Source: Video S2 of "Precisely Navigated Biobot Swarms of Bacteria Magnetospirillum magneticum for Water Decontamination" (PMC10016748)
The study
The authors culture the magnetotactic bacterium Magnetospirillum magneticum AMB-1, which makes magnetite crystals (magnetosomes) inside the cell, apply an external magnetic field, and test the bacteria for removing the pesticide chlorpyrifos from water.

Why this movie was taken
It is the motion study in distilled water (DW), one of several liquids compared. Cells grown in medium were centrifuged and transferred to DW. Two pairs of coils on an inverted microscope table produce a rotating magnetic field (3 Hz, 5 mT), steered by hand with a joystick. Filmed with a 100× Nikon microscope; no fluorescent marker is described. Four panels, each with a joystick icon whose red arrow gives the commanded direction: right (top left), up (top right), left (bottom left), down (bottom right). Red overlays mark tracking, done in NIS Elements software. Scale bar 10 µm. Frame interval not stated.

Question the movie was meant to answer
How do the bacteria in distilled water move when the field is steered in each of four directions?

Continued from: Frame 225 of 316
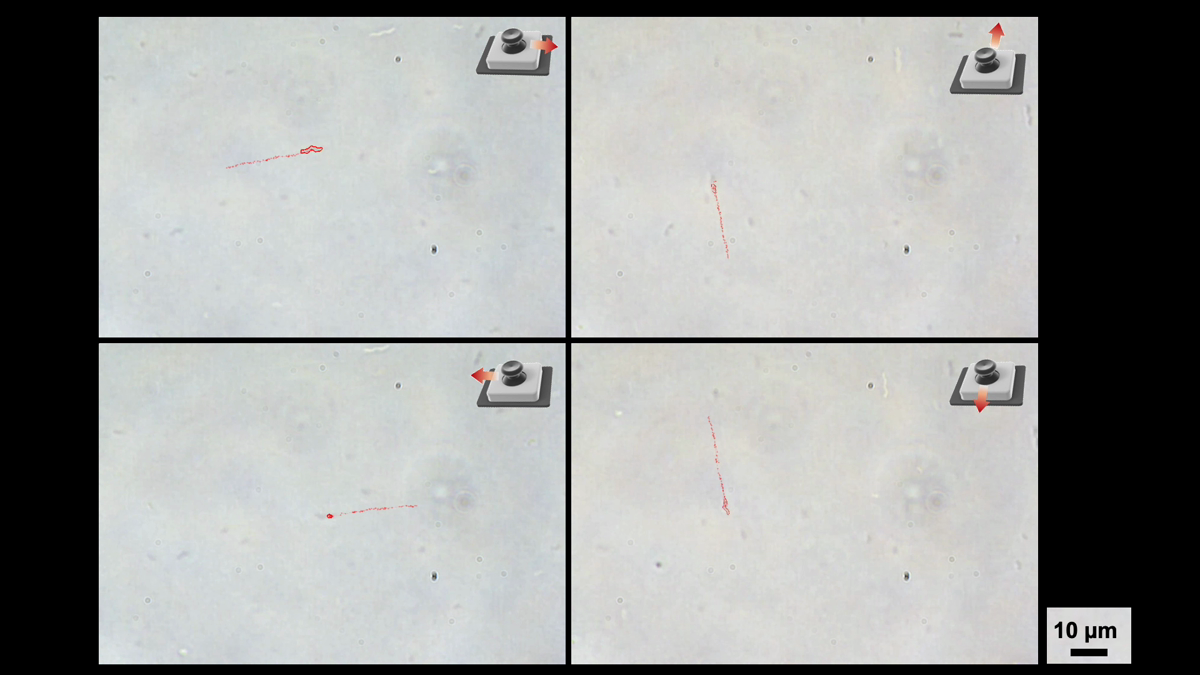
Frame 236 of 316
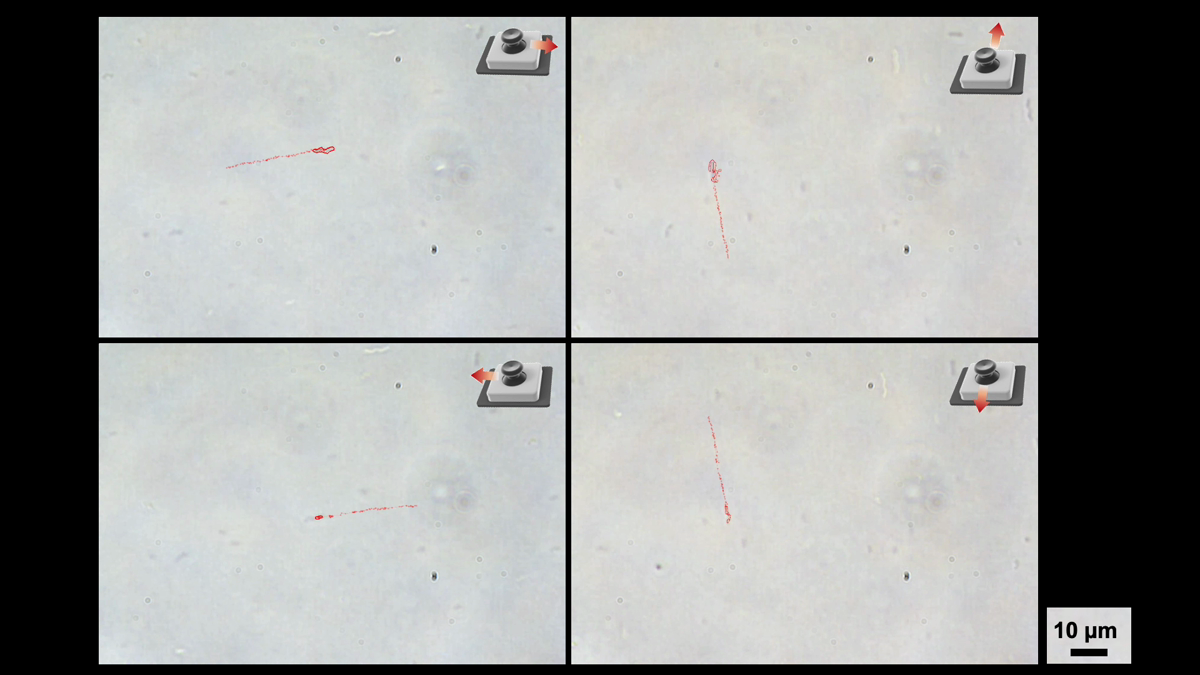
The AMB-1 cells continue under magnetic steering in distilled water, with no visible stop or reversal. The rightward front gains about 3.5 µm over these 11 frames. The leftward cell, traced as a small patch at both ends of the interval, gains about 3 µm, supporting the earlier view that lost contrast, not slowing, reduced its apparent gain. The downward front gains roughly 2–2.5 µm. The upward outline flares, collapses to a speck and regrows further ahead, so the cell advances, but its exact gain is uncertain.

The rightward body loses its clear double bend and looks straighter and more level, as a spiral might when it turns about its long axis. The latest travel of the rightward and upward tracked cells is nearly level and nearly vertical, but these deviations are under 1 µm and probably jitter, because the untracked cells around them keep their usual counterclockwise lean. A lean shared by the whole population still fits a small, fixed coil–camera offset. Thrust remains unresolved.

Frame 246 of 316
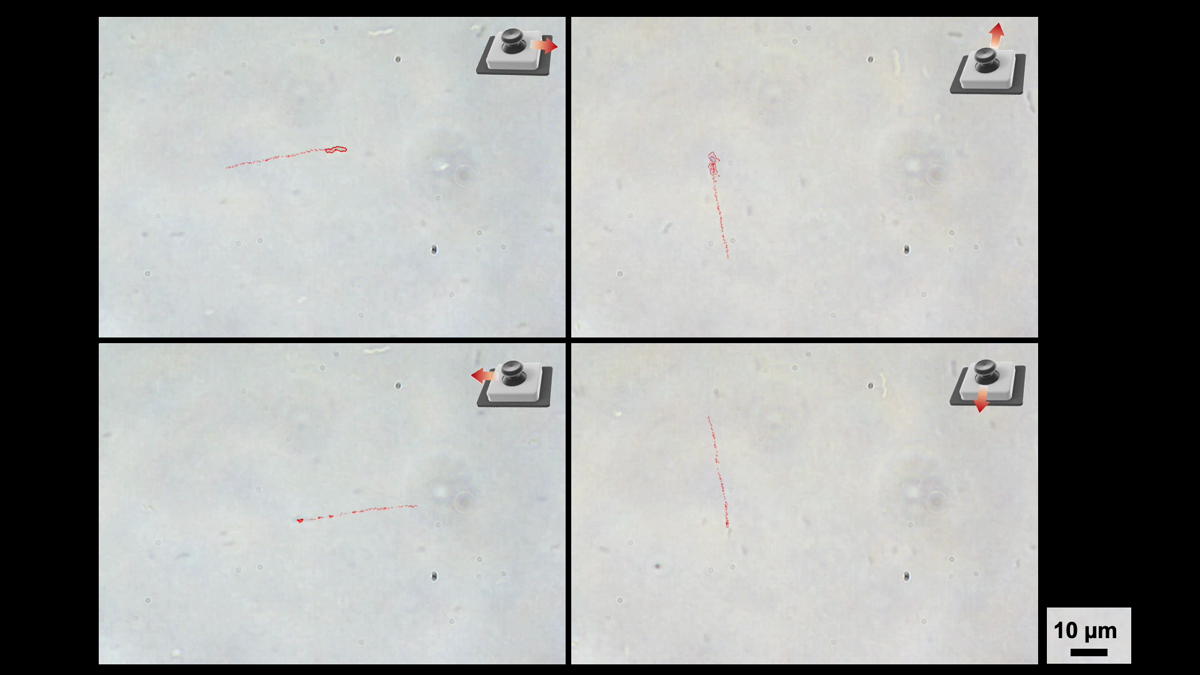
The AMB-1 cells keep travelling under magnetic steering in distilled water, with no visible stop or reversal. The rightward front gains about 3 µm and the upward front about 2 µm. The untracked pale body beside the rightward cell gains only about 1 µm, so it no longer matches its neighbour, whereas other cells in that panel gain 3 µm or more. The leftward patch moves about 5 µm, but part of that may be a shift along a mostly untraced body. The downward outline dwindles to a patch, so its 1.5 µm gain is a minimum.

The rightward body switches between a single arch and a double bend within a few frames as its front advances evenly. Its straighter look in my last note was therefore a passing phase. A spiral turning about its long axis would produce this, although a flickering outline contributes and thrust stays unresolved.

The rightward cell's travel remains level, and the upward and downward cells run nearly vertical for a few frames, while the surrounding cells keep their counterclockwise lean. Single-cell wobble or outline jitter explains the brief level stretches better than a change in steering.

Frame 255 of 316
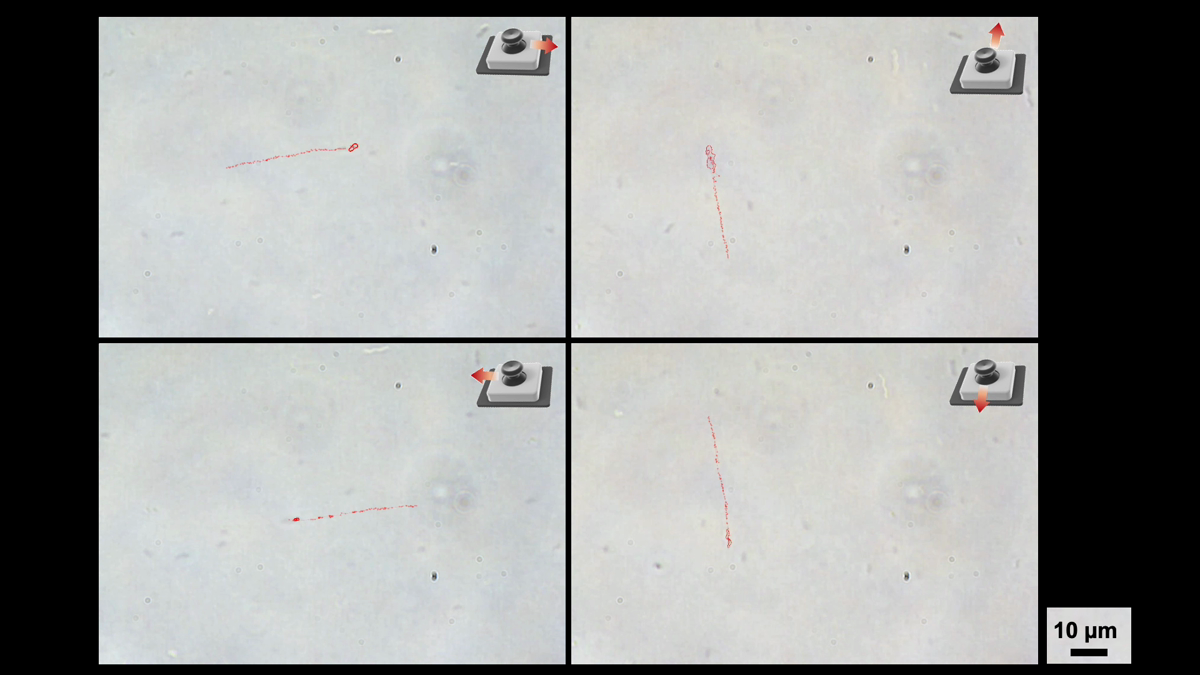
The AMB-1 cells still travel the commanded way in distilled water, without a visible stop or reversal, so magnetic heading control persists and movement has not visibly failed. Over these nine frames the rightward front gains about 3 µm and the upward front nearly 2 µm. The downward outline extends about 5 µm further, but much of that is probably recovery of the faint body ahead of its earlier patch.

The leftward patch edges ahead, then slips back slightly, for a net gain of only about 1 µm. A faint body extends beyond it, so this supports the suspicion that its earlier 5 µm jump was partly a shift along the body, and is not good evidence that the cell slowed.

The rightward cell's long outline shrinks late to a short, tilted, two-lobed patch at its front, again fitting a spiral rolling or tilting through focus. The upward path leans slightly again, like those of its untracked neighbours, as a fixed coil–camera offset predicts. Thrust remains unresolved.

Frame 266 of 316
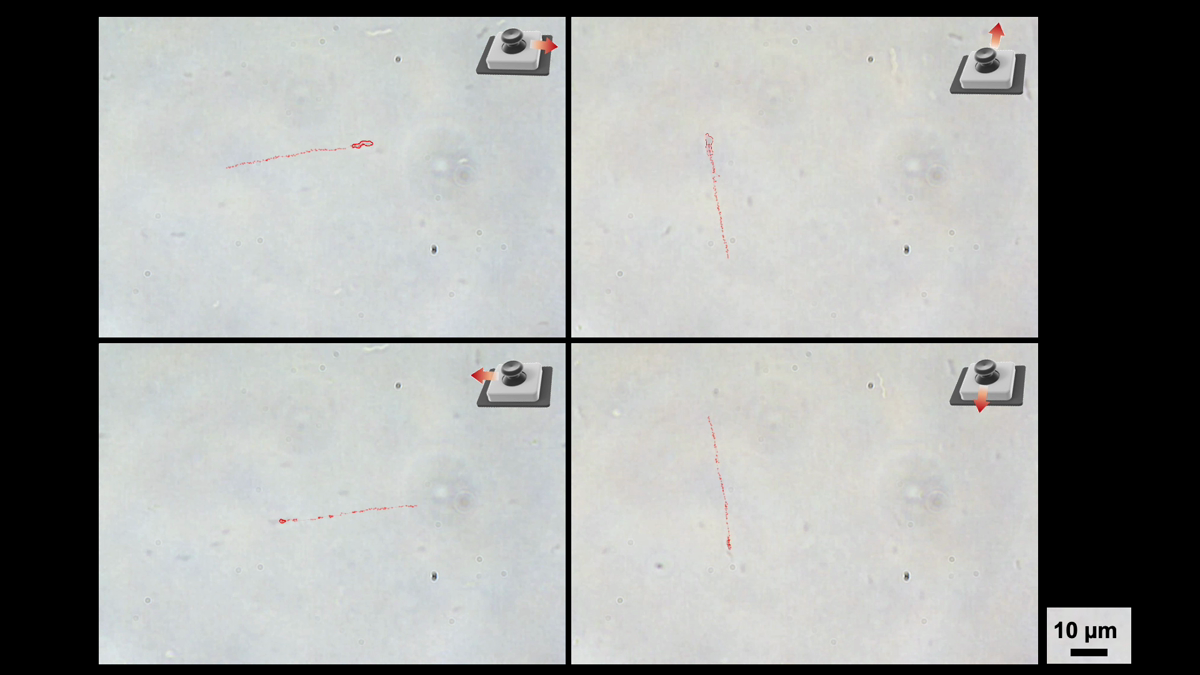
The AMB-1 cells keep travelling under magnetic steering in distilled water, with no visible stop or reversal. Over these 11 frames the rightward front gains about 4 µm and the upward front about 3 µm. The leftward patch also gains 3.5–4 µm, so its last small gain was not real slowing. The downward front gains only 0.5–1 µm while its rear gains more, probably because part of the body lost contrast.

The whole paths now lean a similar 7–10° counterclockwise of command, and the untracked cells, in and out of focus, lean about as much. Cells at different depths would not all be expected to drift alike near glass, so a fixed coil–camera offset is favoured over sideways drift or individual wobble.

Tethered bodies, including the wavy one, sit at matching places in all four panels, so the recordings probably share one patch of the sample and one cell may have been steered in successive recordings. Matching pace among the tracked cells is then no guide to thrust. The freely moving cells still differ several-fold in pace, which leans toward flagella without settling it.

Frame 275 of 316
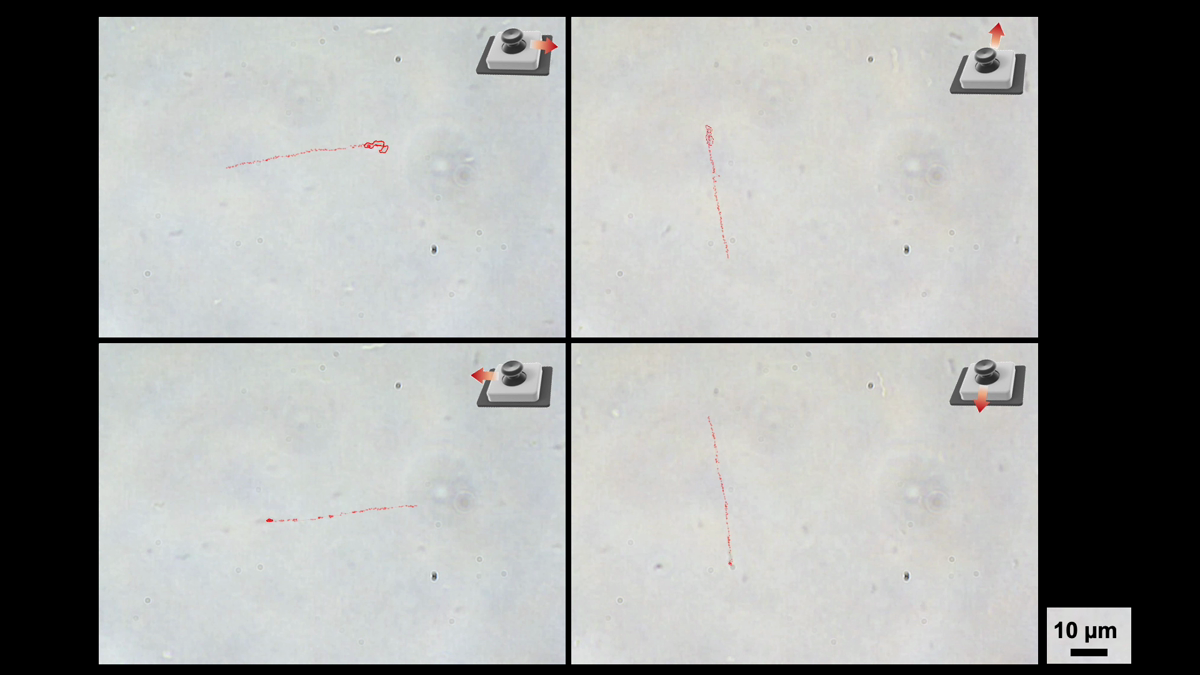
The AMB-1 cells still travel under magnetic steering in distilled water, with no visible stop or reversal. Over these nine frames the rightward front gains about 4 µm and the upward front about 2 µm. The downward front gains 4–5 µm, mostly early, which supports the view that its last small gain was lost contrast rather than slowing. The leftward patch gains about 3.5 µm, but over half comes in one short step, so it probably shifted along the faint body that extends ahead of it.

The rightward outline flares into a loop at its front. A stiff spiral cell would not be expected to fold like this, so the shape probably combines a tilted body with its optical halo.

The leading ends have now moved roughly 32–41 µm, with similar totals in opposite directions. If the recordings shared conditions, steady flow adds little, and magnetic heading control lasts over several body lengths. The source of thrust remains unresolved.

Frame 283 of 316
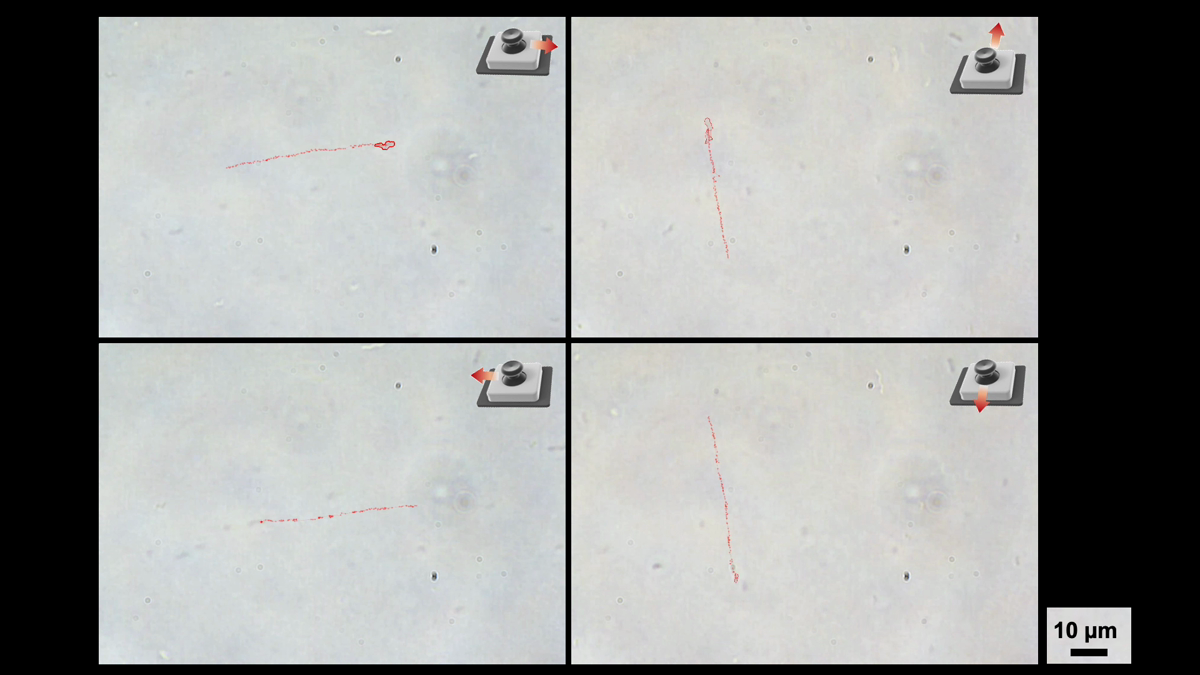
The AMB-1 cells continue under magnetic steering in distilled water, with no visible stop or reversal. Over these eight frames the rightward and upward fronts each gain about 2 µm. The rightward cell's rear gains nearer 3 µm, so its front looks slow mainly because the earlier loop, probably halo, had pushed the outline ahead. That loop vanishes within one frame and the outline then forks, tilts and narrows as the cell advances, supporting a tilted or turning spiral over real folding.

The downward outline extends about 4.5 µm, but it grows from a small patch into an elongated body, so much of this is recovered contrast rather than faster thrust. Its latest path leans further counterclockwise, though a reshaped outline could exaggerate that. The leftward outline dwindles to a speck about 2 µm further on; this cell probably keeps going, but its front is poorly defined.

Magnetic heading control holds, while flagellar and field-driven thrust remain inseparable.

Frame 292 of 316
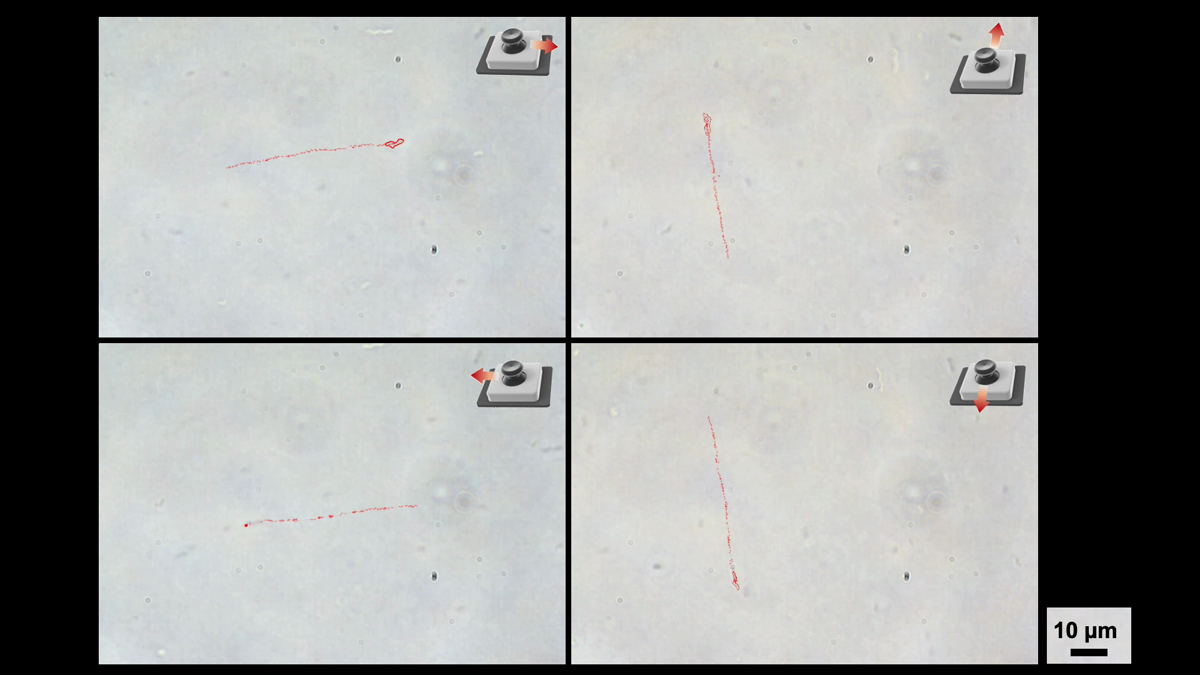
The rightward, upward and downward AMB-1 cells still swim the commanded way in distilled water, without a visible reversal, so the magnetosome chains presumably continue to set heading. Over these nine frames the rightward cell's front and rear both gain about 2.5 µm, good evidence of whole-body travel. The upward front gains only about 1 µm while its rear gains about 2 µm, and the downward front gains nearly 2 µm as its outline lengthens, so neither shows a clear speed change.

The leftward patch gains nearly 4 µm by about frame 288, partly by shifting along a faint body. From then on nothing in that panel moves, not even the loose bodies that had been trembling around the cell, so the recording has ended on a held frame; this is not a pause by the cell.

The leading ends have now moved roughly 35–45 µm and the paths keep their counterclockwise lean, still fitting a coil–camera offset. The rightward outline again forks and tilts without interrupting travel, as a turning spiral might, but this cannot separate flagellar from field-driven thrust.

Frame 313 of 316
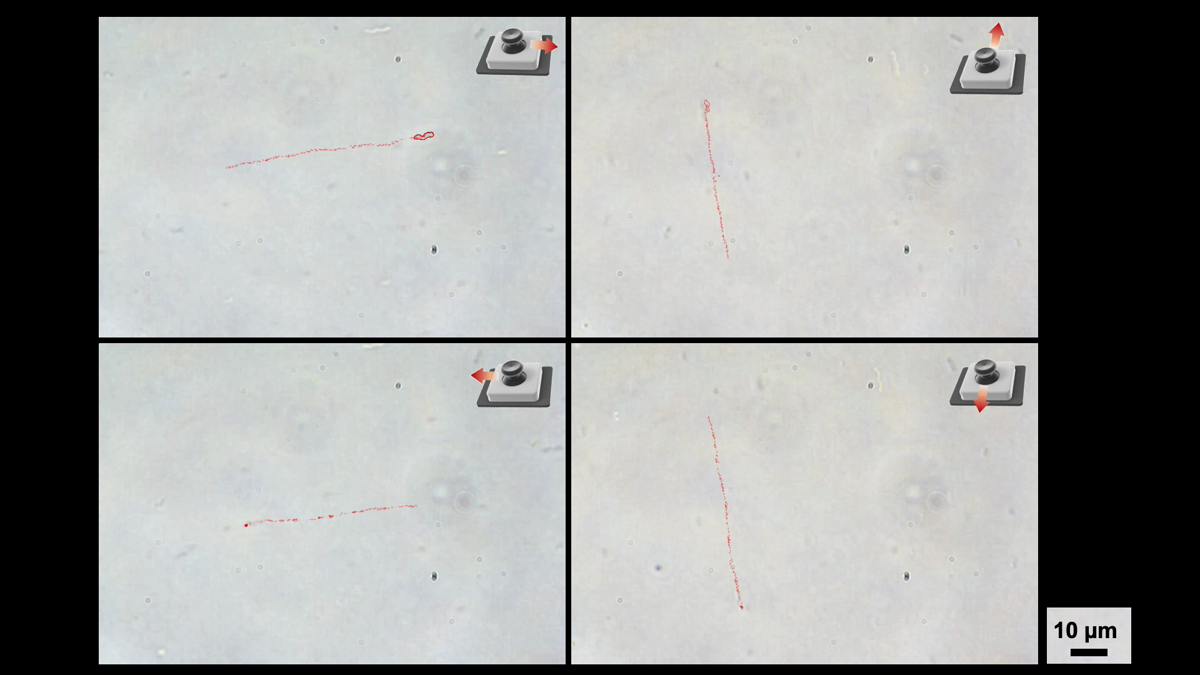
The rightward and downward AMB-1 cells keep travelling under magnetic steering in distilled water. Over these 21 frames the rightward cell's front and rear both gain about 8 µm while it stays elongated, and its untracked neighbour gains about 6 µm, so both travel as whole bodies. The dark body moving against the command covers a similar 6 µm the other way. The downward cell gains about 5 µm, though its outline ends as a speck and its true front is unclear.

The upward cell gains about 3.5 µm before its whole panel stops changing from about frame 306, and the downward panel does the same from about frame 311; the leftward panel does not change at all. Loose bodies lose even their thermal jitter in each, so these recordings have ended on held frames and the cells did not stop.

Leading ends have moved roughly 39–53 µm without visible reversal, showing that these cells still follow the field in all four directions, with a 7–10° lean. Whether flagella or field-driven rotation supplied the thrust remains unresolved.

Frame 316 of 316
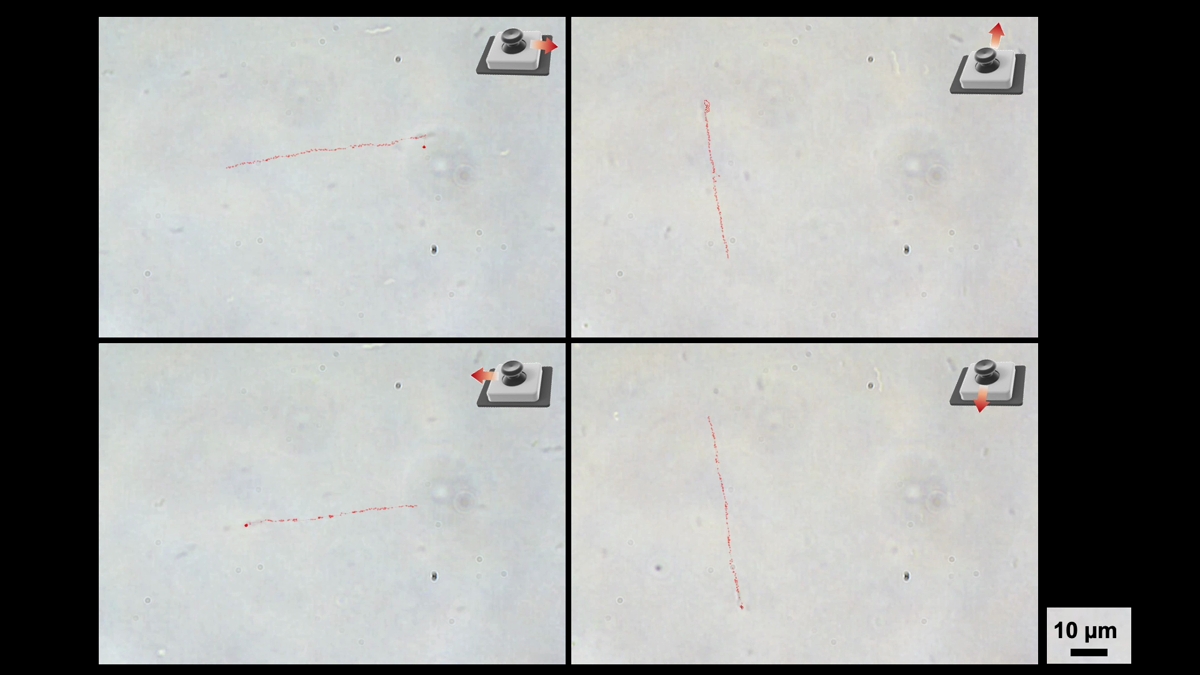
The AMB-1 cells show almost no further travel over these last three frames, and nothing suggests that magnetic control failed. The rightward cell's front gains only about 0.5 µm in one frame, then its outline vanishes while a faint elongated body remains at the path's end, still pointing along its course. The red mark jumps to a speck about 3 µm to one side, too far and too abrupt to be a swimming turn; the tracker has probably lost the cell as its contrast fell. The other panels do not change at all, which fits recordings held on their last frames, so these stops say nothing about exhaustion or osmotic damage.

Overall, the tracked AMB-1 cells in distilled water travelled lengthwise for roughly 40–55 µm in all four commanded directions without a visible reversal, and most free cells around them went the same way at their own, unequal speeds. This is consistent with magnetosome chains setting heading while each cell sets its pace. Speed remains unknown without a frame interval, and separating flagellar from field-driven thrust would need field-off and non-motile controls.

